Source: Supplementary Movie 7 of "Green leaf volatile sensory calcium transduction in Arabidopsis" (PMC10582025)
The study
The authors expose living Arabidopsis plants carrying a fluorescent calcium sensor to volatiles released by damaged plants, or to single purified volatiles, and film cytosolic calcium across the plant with a wide-field fluorescence microscope.

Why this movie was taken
To treat only one leaf with a volatile while filming the rest of the same plant. Leaf 1 (L1) of an intact plant, about two weeks old, was passed through a hole in the side of a square plastic dish and the hole was filled with agarose gel. L1 was then exposed to (Z)-3-hexenal (Z-3-HAL), a six-carbon green leaf volatile, from a 3.0 M solution in DMSO. The plant expresses GCaMP3 (green, brighter when cytosolic calcium is higher). Single view: the lone leaf at right, beyond the dark band, fits the separated L1; the rest of the plant is at left. Leaves are not labelled. The printed clock runs from 0 to 1320 s over 495 frames, about 2.7 s apart if evenly spaced. The exact moment of application is not marked, and there is no scale bar.

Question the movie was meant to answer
When one leaf is exposed to Z-3-HAL, does calcium change in that leaf or in the rest of the plant, and if so when and where?

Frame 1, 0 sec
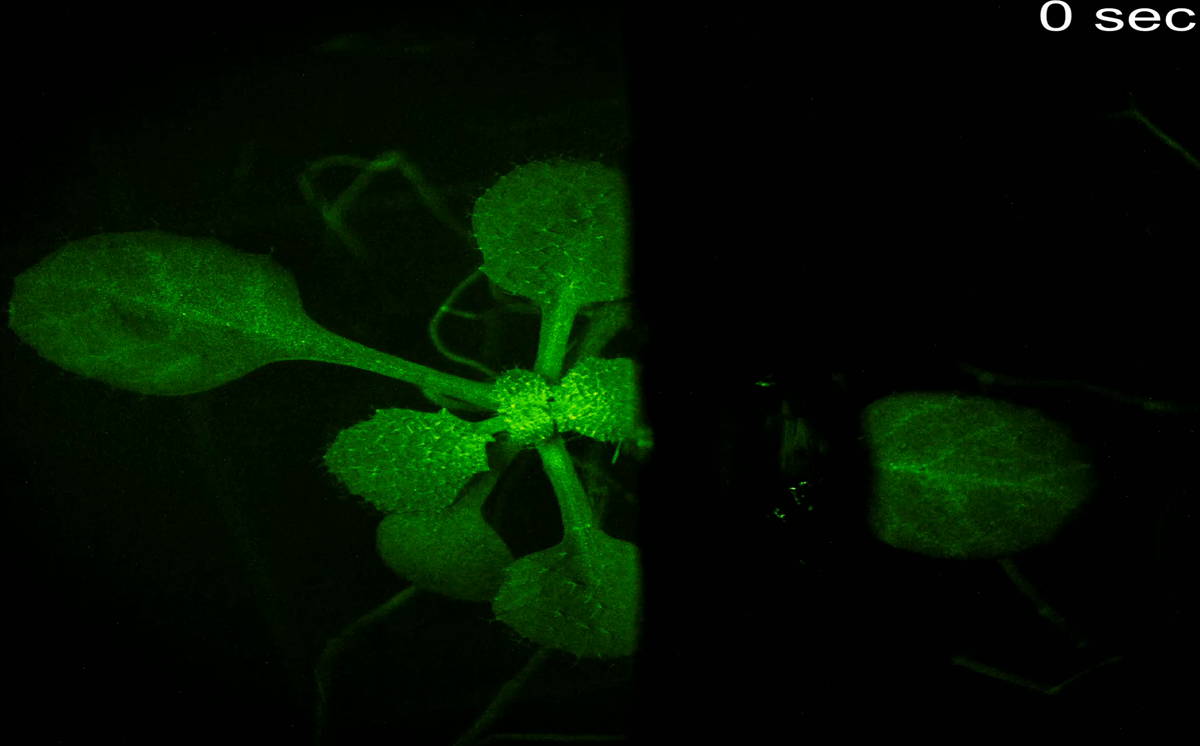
This is an intact Arabidopsis rosette whose cells make GCaMP3, so each leaf reports its own cytosolic calcium. Plant cells keep that calcium at roughly 100 nM by pumping it into the vacuole, ER and cell wall; when channels open, it floods back in and can switch on defence genes. Damaged leaves make Z-3-HAL within seconds from membrane fatty acids, and neighbouring leaves probably take it up largely through stomata. Here only L1, sealed off beyond the dish wall, will meet the vapour, while its petiole should still join it to the rosette. The experiment therefore separates a local response to the volatile from a signal sent through the plant; in wounded Arabidopsis, glutamate-receptor-like channels carry calcium waves along the vasculature to distant leaves within minutes.

For now the plant looks at rest. L1 glows dimly and fairly evenly, slightly more along its midrib and side veins, with no bright patch or front. The young leaves around the shoot apex are brightest, probably because their small, cytoplasm-rich cells overlap and hold more sensor per area. GCaMP3 brightness depends on sensor amount as well as calcium, so these differences set each leaf's baseline, and only change over time will reveal signalling.

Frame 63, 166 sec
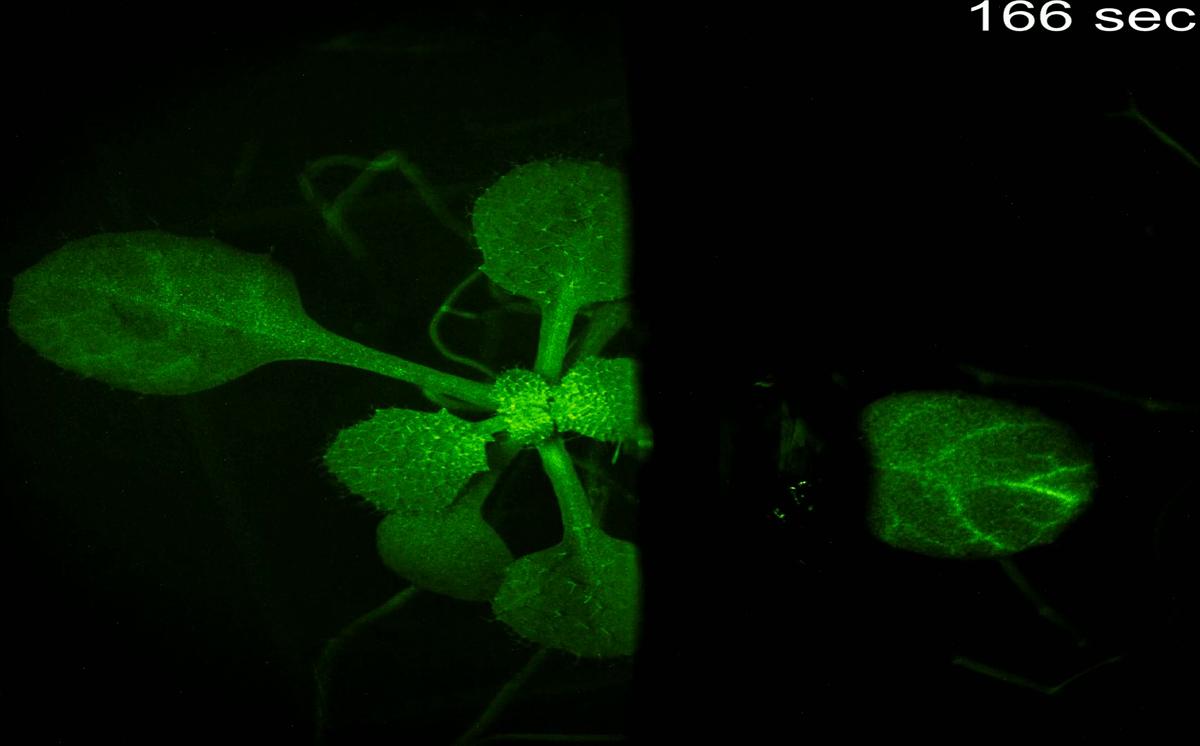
L1 has begun to respond: calcium rises weakly across the blade, then strongly along the veins. The leaf stays at rest until about 84 s. From about 95 s GCaMP3 brightens slightly almost everywhere, even in the basal half, as fine speckle rather than a front; there it gains only about a tenth and levels off by 150 s. Veins near the tip start to outpace it, reaching half above rest at about 117 s. By 166 s those distal veins are brightest and side veins toward the margins have joined them, while the midrib near the leaf base has not brightened.

The weak early rise may include guard cells, the first cells to meet vapour; they brighten as speckle in leaves with the sensor only in guard cells (same study, Supplementary Movie 8), but single cells are not resolved here. In the veins, calcium channels are probably opening in cells in or around them, either because Z-3-HAL enters there first, perhaps through pores at the tip and margin, or because these cells relay a signal started in nearby blade cells. Thicker, sensor-rich vein tissue could also exaggerate the contrast.

The other visible leaves and the shoot apex show no clear change, so the response is local so far. Because the application time is unmarked, the delay cannot be read as sensing time.

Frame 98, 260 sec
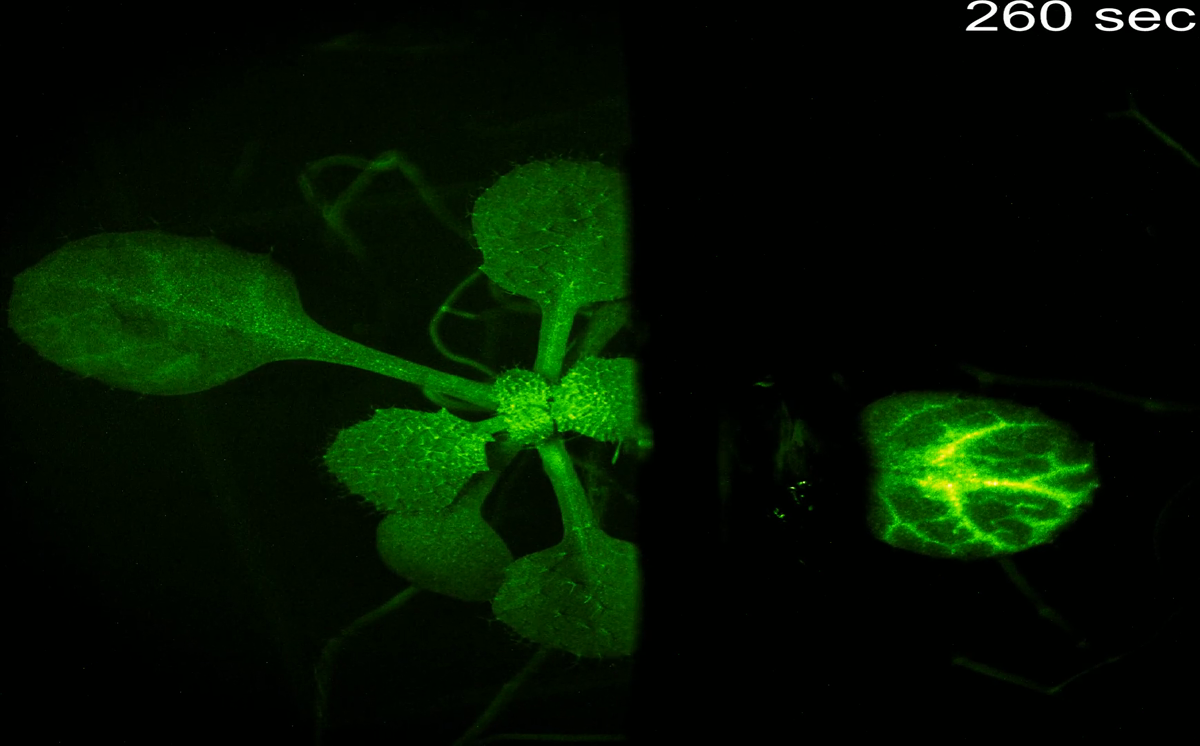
The calcium rise in L1 now runs from the tip and margins inward, converging where the side veins join the midrib. The distal midrib fork brightens first, to about 196 s. The inner ends of the side veins and the midrib junction follow by 214 s; the distal midrib is still the brightest tissue at 226 s, but by 244 s the junction and the tissue around it have overtaken it. The distal veins stay raised, so the response is spreading and accumulating rather than passing as a brief pulse, and the blade between veins remains much lower.

This order fits a signal relayed along the veins, perhaps by calcium channels opening cell to cell. It also fits Z-3-HAL reaching the tip first and deeper tissue later, with each region responding on its own. The rise takes about 100 s to travel from the tip to the junction, roughly half the visible blade. There is no scale bar, but even a blade 1 cm long would give only about 50 µm/s, below the 60 to 1000 µm/s reported for wound waves along Arabidopsis veins (PMC9586480). That slowness makes a wound-type vascular wave less likely.

The midrib nearest the agarose is still comparatively dim, and the rosette has not changed, so no signal has visibly left L1.

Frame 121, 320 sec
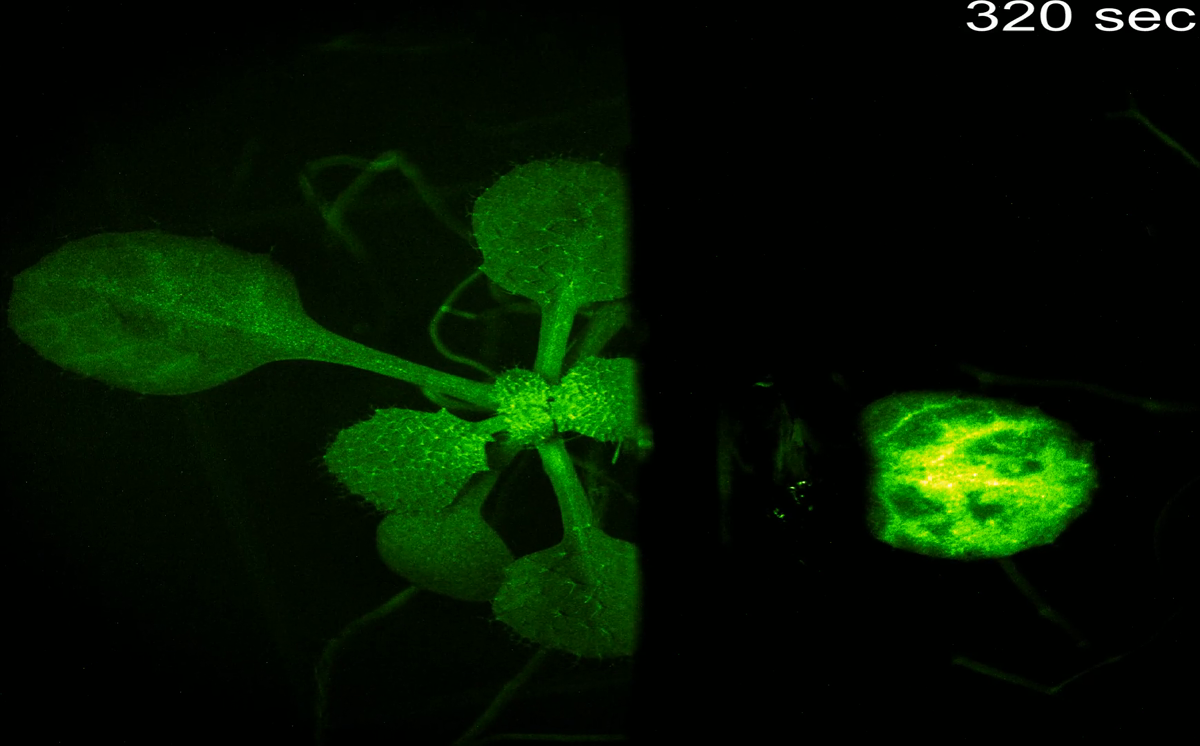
Calcium in L1 is now spilling out of the vein network into the blade, so tissue between the veins, probably mesophyll, has joined the response. The veins and midrib junction go on thickening and brightening, while tissue along one distal margin fills in from about 250 to 280 s. From about 285 s the tissue around a fine vein in the distal blade lights up, and by 300 to 320 s most of the distal blade and one side have filled in. The distal veins stand out less, mainly because their neighbours have caught up. The margin tissue that filled first already dims slightly by 320 s, so the response between veins may be brief.

The cells still low form shrinking islands inside the vein loops, away from the larger veins. That pattern fits a signal passing outward from veins cell to cell, but mesophyll that takes up Z-3-HAL through stomata and needs a higher dose or longer exposure would also respond late. Mesophyll can respond strongly: with the sensor only in those cells, tissue between the veins lights up while the veins stay dark (same study, Supplementary Movie 9). Wide-field imaging cannot separate the cell layers here.

The response is uneven: the opposite side margin and the tissue nearest the agarose lag. The rosette still shows no clear change, so even this strong rise remains within L1.

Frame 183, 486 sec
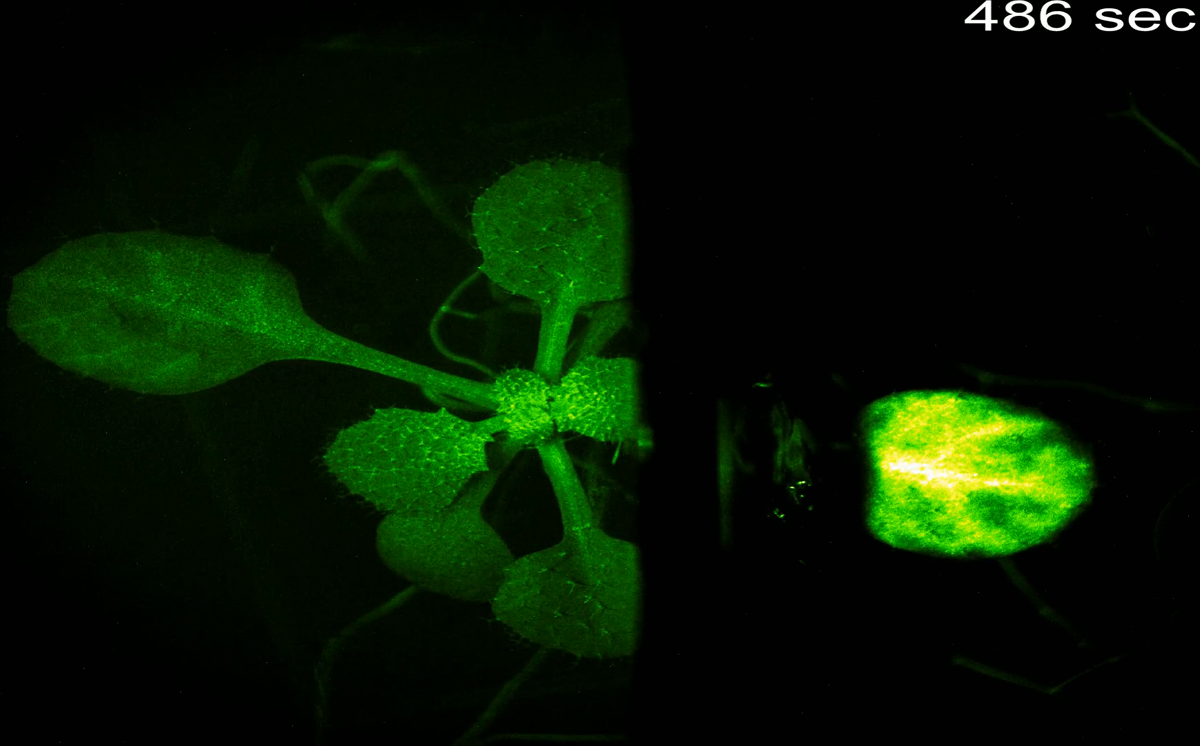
Calcium in the tissue between L1's veins passes as a brief first wave, while the midrib keeps climbing toward the leaf base. Islands in the distal blade peak at about 340 to 365 s, and patches in the basal half, on the side that filled first, at about 375 to 425 s; each then loses roughly 40% of its rise or more, so dim patches return behind the wave and the veins stand out again. From 404 s the midrib toward the agarose is the brightest tissue. The lagging side margin joins by about 430 s, and only the outermost basal corner is still low at 486 s.

The dip is already reversing: tissue at the distal margin turns upward from about 380 s, and most distal patches from 420 to 460 s, although they still look dim at 486 s. Cells between the veins probably close their channels and pump calcium back into stores and the cell wall before entry picks up again, whereas cells in or around the veins have influx that matches or exceeds removal. Leaves with the sensor only in mesophyll show a similar base-ward pulse (same study, Supplementary Movie 9), which supports mesophyll as its source. A changing dose or cell damage could contribute.

High calcium has reached the blade's petiole end. The gel beside it brightens too, as light scattered from L1 would, but the visible rosette remains unchanged, giving no sign of a signal passing onward.

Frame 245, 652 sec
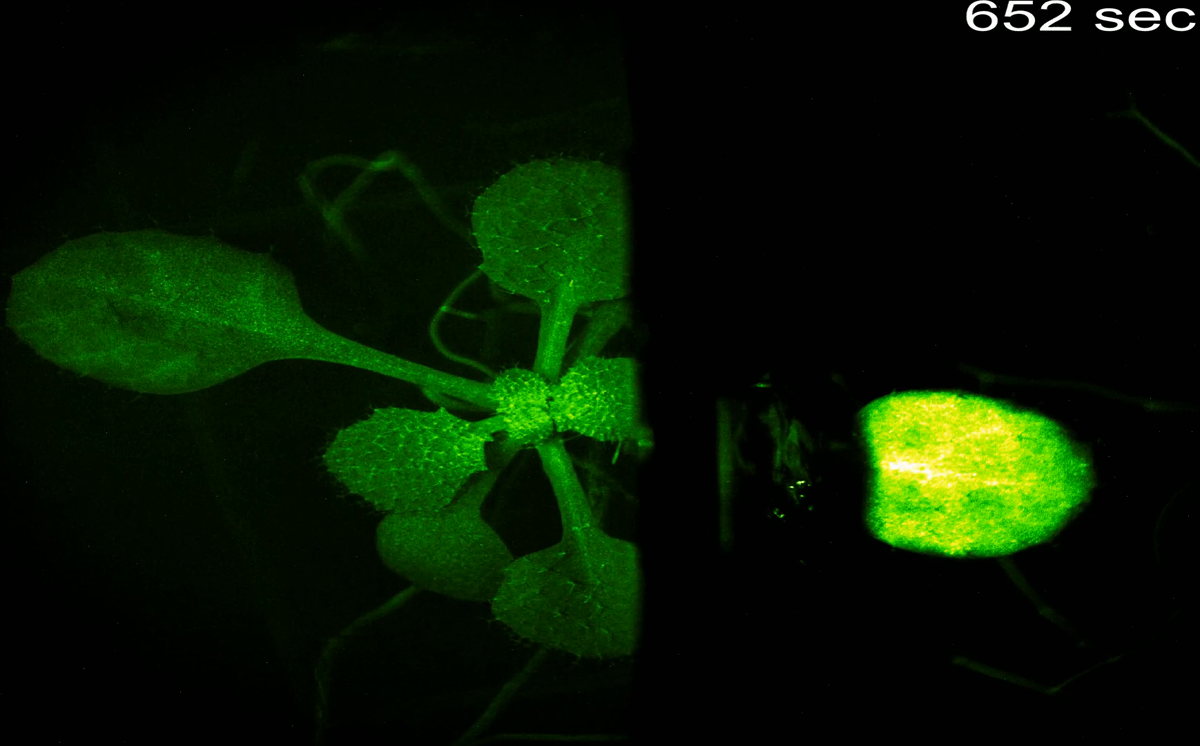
Calcium in L1 continues its second rise in the tissue between the veins, turning a vein-centred pattern into a high, nearly leaf-wide one. Most dim patches are much brighter by 570 s, and in the distal blade they pass the level of their first brief peak; one patch beside the basal midrib keeps falling until about 540 s before it turns upward. The outermost basal corner, the last tissue to respond, fills in by about 600 s. From 594 to 652 s only weak patches remain, and change is slower.

Mesophyll-rich areas are probably admitting calcium again faster than pumps remove it, through renewed channel opening, continued Z-3-HAL uptake or a signal from neighbouring veins. The epidermis may also be joining late: with the sensor only in that layer, leaves brighten slowly from about six minutes (same study, Supplementary Movie 11). Pumps failing in cells stressed by a high dose could look similar.

The side veins stand out less, and calcium along the midrib and its junction falls slightly from about 480 to 520 s onward, so vein-associated calcium has passed its peak. The tip, among the first tissue to respond, is lower than the central blade. Only the core of the basal midrib nears the display ceiling.

The visible rosette still shows no clear change, so more than eight minutes after L1 began responding, its sustained rise has produced no visible calcium wave there.

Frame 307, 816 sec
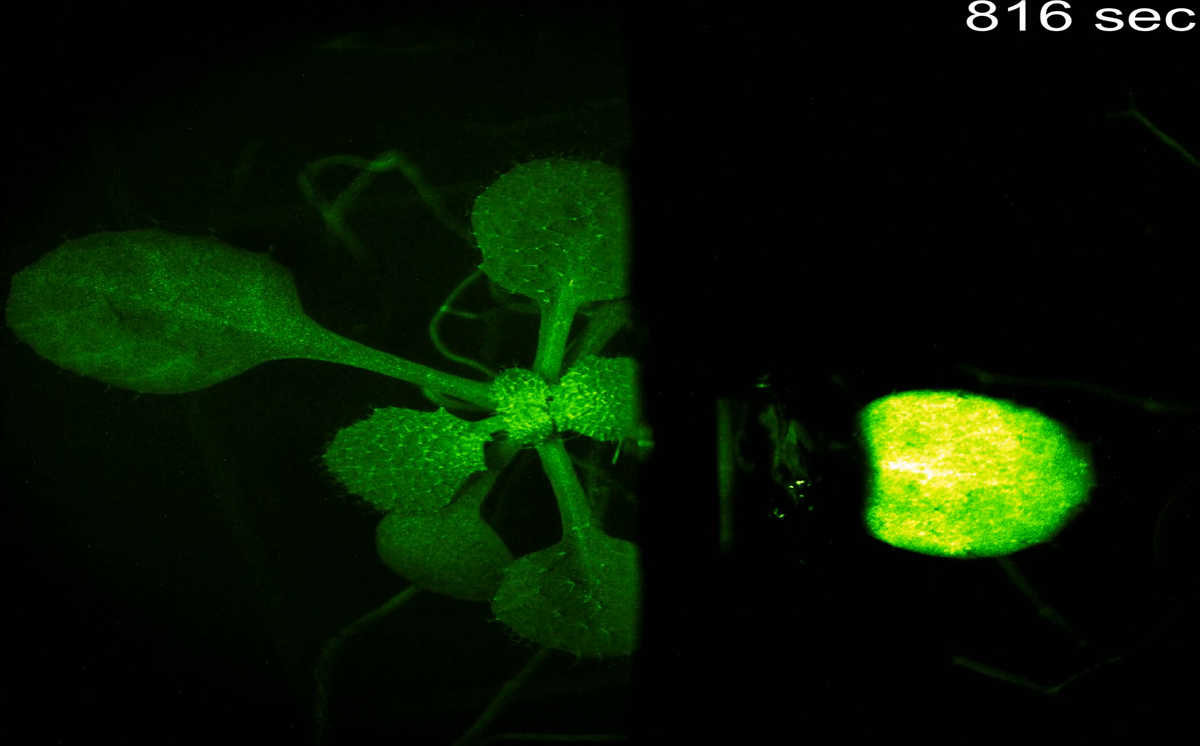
L1 approaches a sustained calcium plateau, and its tissues are becoming more alike. The last weak patches between the veins, including those beside the basal midrib, fill in slowly, mostly by 762 s, and the leaf as a whole gains less than a tenth, reaching its highest level near 800 s. The distal midrib and side veins now barely stand out from the mesophyll-rich blade. What remains is a shallow gradient, highest around the basal midrib and lowest at the tip.

So slow a change probably means calcium entry and removal are nearly balanced, with channels kept open by Z-3-HAL still arriving or by its reactive products in the cells. Cells whose membranes or pumps have been damaged by a high dose could hold calcium up in the same way, and GCaMP3 near its ceiling would hide further rises. Recovery would argue against lasting damage, but none is clear yet.

The visible rosette still shows no clear change, so prolonged high calcium in L1 is not enough to raise it visibly there.

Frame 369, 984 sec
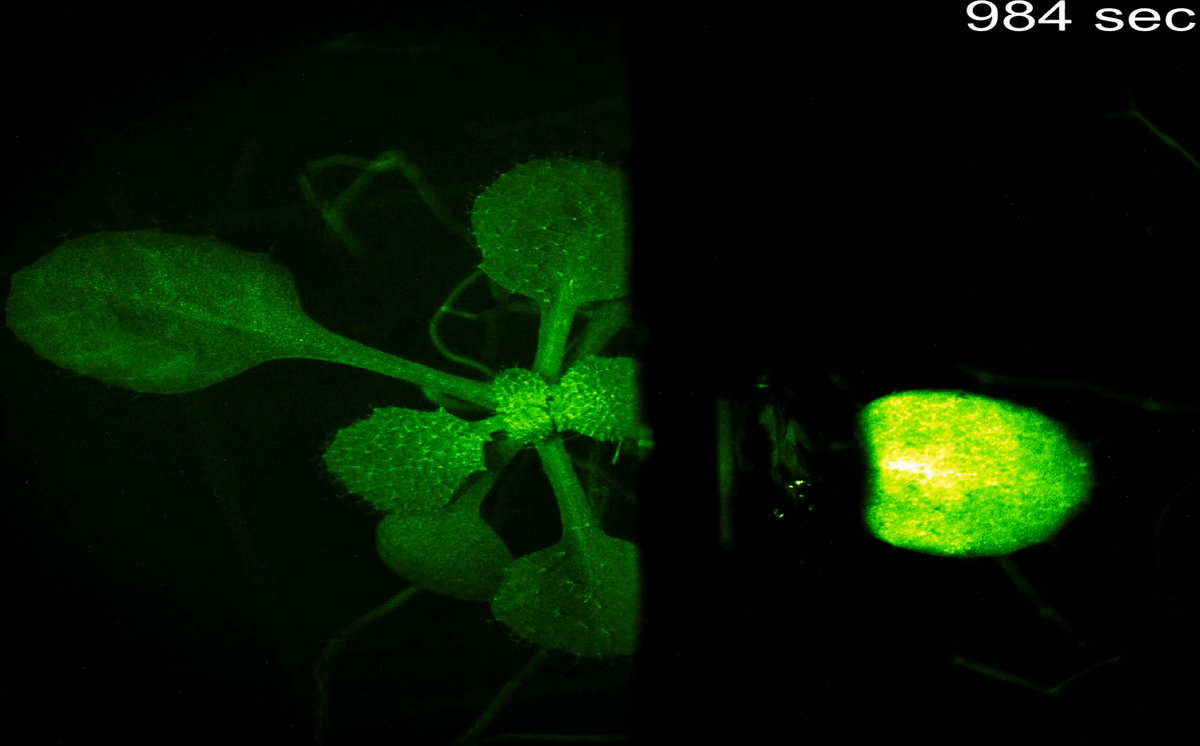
Calcium in L1 is starting to ease down from its plateau, slowly and from the tip end first. GCaMP3 dims little by little through the tip and distal blade from just after 816 s, most clearly along the distal margins, and by 984 s the distal blade has lost about a quarter of its rise. The strongest signal is now confined more to the basal half. The basal midrib barely changes, although near-saturated signal in its core could hide a fall there.

The tip responded early and the base late, so recovery roughly follows the order of activation. Distal cells are probably now removing calcium faster than it enters, as their channels close or Z-3-HAL is used up. Photobleaching alone should not spare the base so clearly, but damaged cells losing sensor could also dim. A partial fall therefore does not yet prove healthy recovery.

The rosette leaves stay within a few per cent of their starting brightness, several of them slightly dimmer, and show no travelling front, so there is no sign of a systemic response.

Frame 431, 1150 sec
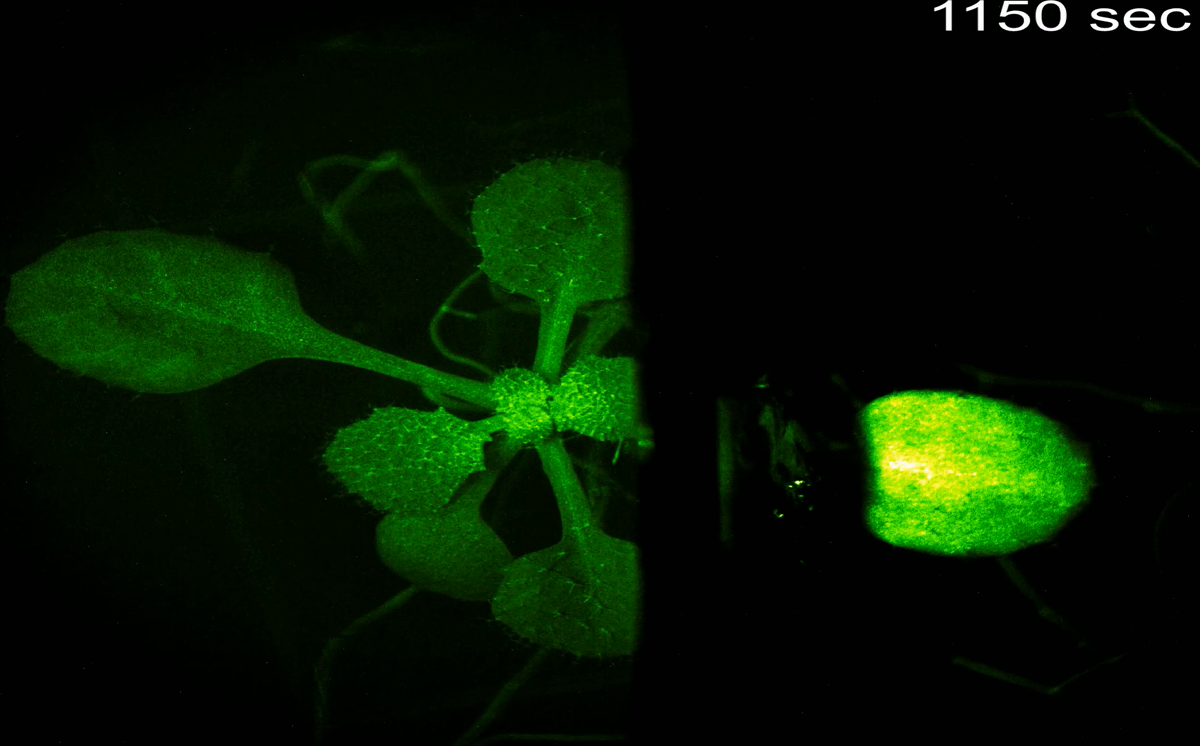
Calcium in L1 keeps falling, and the decline has now moved from the tip into the basal half. GCaMP3 fades gradually, with no sudden step. One side of the blade dims well ahead of the other, and by 1122 to 1150 s the strongest signal is a band along and beside the midrib, widest at the base. Even the basal midrib now dims slightly as its near-saturated core shrinks.

Removal probably now exceeds entry across most of the blade. Midrib tissue may recover later because it was activated late, although its thickness could also keep it bright. The two-sided difference suggests uneven Z-3-HAL exposure or uneven damage. The rosette keeps its brightness under the same imaging, which argues against general bleaching, though calcium-bound GCaMP3 absorbs more light and could bleach faster. Sensor loss from dying cells also remains possible, because L1 is still far above rest.

The rosette shows no wave or clear rise, so the response still looks confined to L1.

